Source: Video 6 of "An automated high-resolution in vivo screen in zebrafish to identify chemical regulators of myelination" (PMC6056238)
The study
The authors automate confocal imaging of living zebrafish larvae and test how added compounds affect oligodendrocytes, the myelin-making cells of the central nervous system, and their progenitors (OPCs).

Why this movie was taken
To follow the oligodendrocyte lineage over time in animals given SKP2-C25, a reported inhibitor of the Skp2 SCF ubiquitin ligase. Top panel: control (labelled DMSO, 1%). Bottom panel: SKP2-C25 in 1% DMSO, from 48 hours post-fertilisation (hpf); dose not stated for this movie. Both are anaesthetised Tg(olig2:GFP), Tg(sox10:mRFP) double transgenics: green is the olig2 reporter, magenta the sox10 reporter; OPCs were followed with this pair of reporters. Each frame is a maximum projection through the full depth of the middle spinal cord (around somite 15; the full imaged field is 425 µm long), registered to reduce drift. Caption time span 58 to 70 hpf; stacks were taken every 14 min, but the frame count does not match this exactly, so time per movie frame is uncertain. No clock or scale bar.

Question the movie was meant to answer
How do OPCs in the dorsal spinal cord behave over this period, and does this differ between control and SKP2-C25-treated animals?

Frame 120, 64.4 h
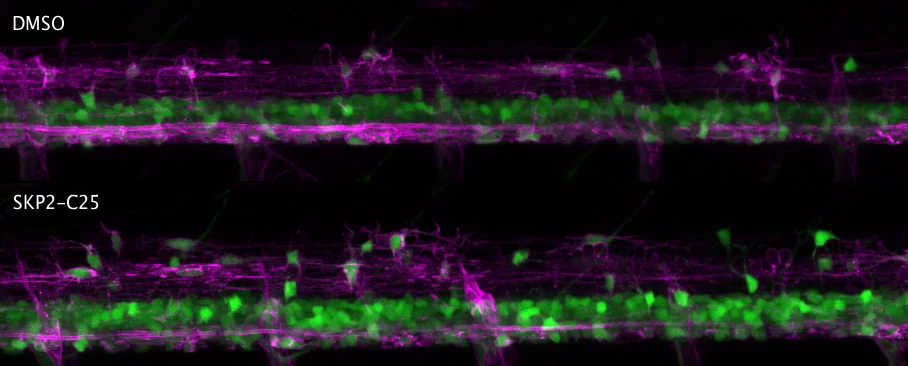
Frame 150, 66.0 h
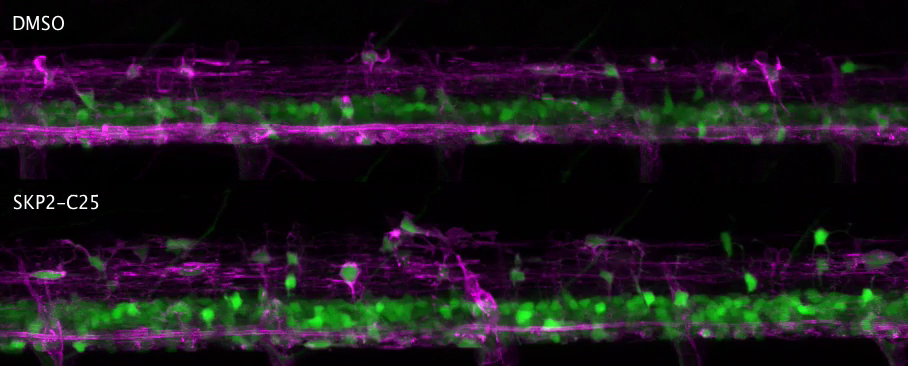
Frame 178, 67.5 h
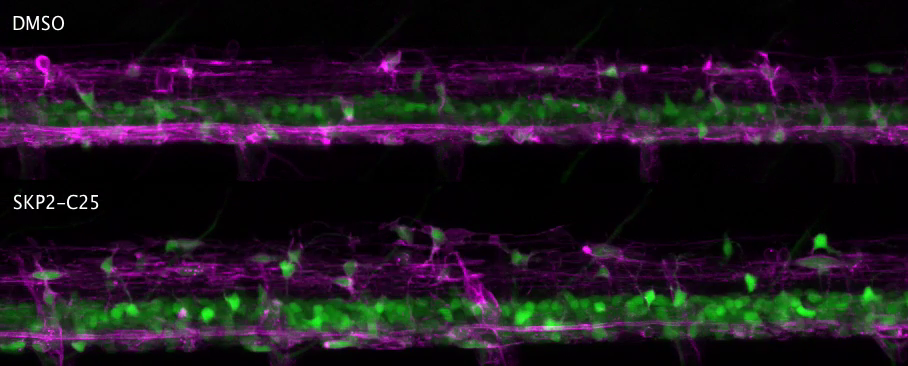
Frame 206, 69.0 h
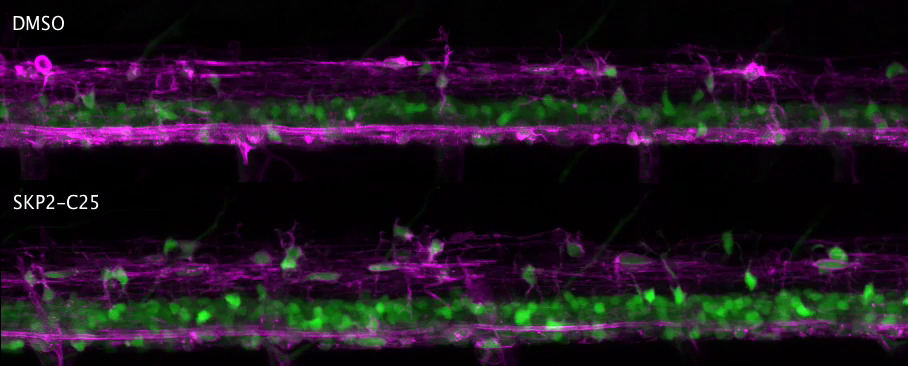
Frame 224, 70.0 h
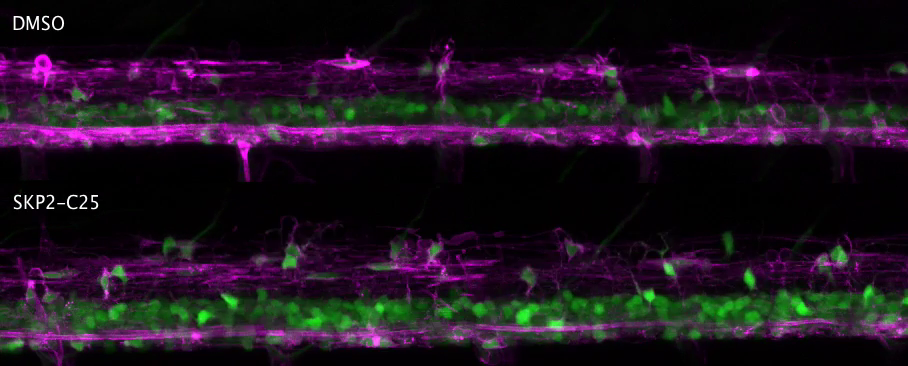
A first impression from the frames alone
OPCs appear to stop travelling about 1.5 to 2 h before they divide. Seen: the first divider climbs from the band, settles in the tracts by about 64.1 to 64.4 h, loses its tapered shape and rounds almost in place until it splits near 66.3 h. The second makes its glide along the cord before about 66.0 h, lies as a stationary spindle, then rounds at 67.9 h. The third makes its long glide by about 67.3 h, flattens among the axons, stays put, then rounds at about 69.2 to 69.3 h. The shared order is glide or climb, settle, pause, round, divide. Inference: migration and G2/mitosis may be mutually exclusive in OPCs, or a stable axonal niche may permit division. Established: cells generally round and release adhesions at mitosis, but a pause this long exceeds mitotic rounding. Caveats: three cells, one animal, third division only probable, and some OPCs pause without dividing.

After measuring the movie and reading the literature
Resting before division is not clearly special
In one drug-treated fish, two of three myelin-cell progenitors sat still for about two hours before dividing, but all seven tracked neighbours that were not seen to divide also rested that long at some point, so a link between stopping and dividing is not shown.

What cannot be tested here comes first: there is no cell-cycle reporter, only one treated animal, and no dividing control cell was noticed in a low-zoom scan of every control stack. Cause is therefore untested. What can be tested is whether the cells stopped, and whether cells that did not divide stopped as long.

The movie holds 53 real stacks at 14 min with at most 0.1 px of jitter. The claimed history holds in 2 of 3 cells. Divider 1 climbs to the tracts by about 63.8 h, then stays within ~2 um for 1.9 h while it rounds and enlarges, showing two lobes at 66.4 h. Divider 2 glides about 60 px, lies still as a spindle for 1.9 h, rounds at 68.0 h and splits. This second division appears to be the one printed in Figure 4-figure supplement 1B. The third cell lies flat for about 1.2 h, then shifts ~19 px (~8 um) at 68.5 h, only ~0.9 h before it rounds; its division is probable only. A fourth, unlisted cell rests for 3.5 h, rounds, then dims without a visible split.

Resting is common among treated cells not seen to divide: 7 of 7 had at least one still window of 112 min, and 34% of their windows were within 4 px. Several rested 3-4.7 h. At the per-cell rate of 0.38, at least two resting dividers out of three would arise by chance about one time in three, and two of two about one in seven. The figures against this reading are stated too: using only the five cells with clear sox10 the rate is 0.29, giving 0.20 and 0.084, and counting the fourth cell as a third clean divider gives 0.024. Windows overlap, so these are guides, not significance tests. The control tracks proved weak comparators, since some may be differentiating cells and one changes identity, and I do not rely on them.

The best account, inferred, is stop-and-go travel with long rests, from which some cells divide, plus ordinary mitotic rounding. A real stop of migration before mitosis is not excluded, and needs many tracked divisions with a cell-cycle reporter. An axonal niche and a drug effect are untested.

The paper counts migration and division but, in what I read, does not align them. The nearest opened paper, PMC8473979, measures zebrafish OPC speed and proliferation separately. Video 4 is a static demo, so repetition is not testable.

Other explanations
1. Migration shuts down in G2, 1.5-2 h before mitosis. For: 2 of 3 dividers still for 1.9 h; divider 1 grows and rounds long before its split; 0.024-0.084 figures above. Against: divider 3's late shift; 7 of 7 non-dividers rest as long; no cell-cycle marker. About 0.15.
2. A stable axonal site permits division. For: the three lie among dorsal sox10+ tracts. Against: undivided cells rest there too; site never tested. About 0.05.
3. Drug effect (e.g. a longer G2). For: all divisions seen are in the treated fish. Against: no control divider to compare; controls also rest, though those tracks are weak. About 0.08.
4. Artefact. Repeated frames removed and jitter at most 0.1 px; but movement along the projection axis is invisible, so 'still' means still in x-y only. About 0.07.

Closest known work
Nearest opened: PMC8473979 (passages), zebrafish OPC time-lapse from 55 hpf with speeds and reduced proliferation in met mutants; it treats migration and division as parts of tiling, citing Kirby 2006, but the passages seen do not align motion to division. What would be left as new is only that alignment, which here rests on 2 of 3 cells and is not separated from chance. Others: PMC6056238 (opened), same movie, division shown and counted, no pause analysed. PMC9630450 (passages opened), migrating Olig2+ astrocyte progenitors in mouse slices, one tracked through division, no pause measured in passages seen. PMC5207515 (passage opened), go-or-grow as a glioma proposal that its model does without. PMC2791877 (abstract only), brief nuclear movement just before mitosis in zebrafish retina. From memory, untested: Farin 2006 and Assanah 2009 on migrating glioma or glial progenitors pausing to divide. Hughes 2013 not openable.

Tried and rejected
Divider 3 tracks on the bright neighbour and on a pale static cell were rejected by eye. Divider 1 positions before k24 are contaminated by the ventral band. C5 and C6 were cut at k38, where they meet, and have weak sox10; without them 8-interval resting at 4 px is 34/129 (26%), lower than 34%, which counts against my reading. C7 and N1 (possible neurons) and C9 (too short) were left out. Treated tracks were checked by eye only every fourth stack. Control tracks, checked late: m133 and m190 barely move and m190 and m544 carry sheath-like sox10 streaks, so they may already be differentiating; m722 appears to change cell; m345 has no still window (0 of 10), m776 no full window; the control rates are therefore not relied on.

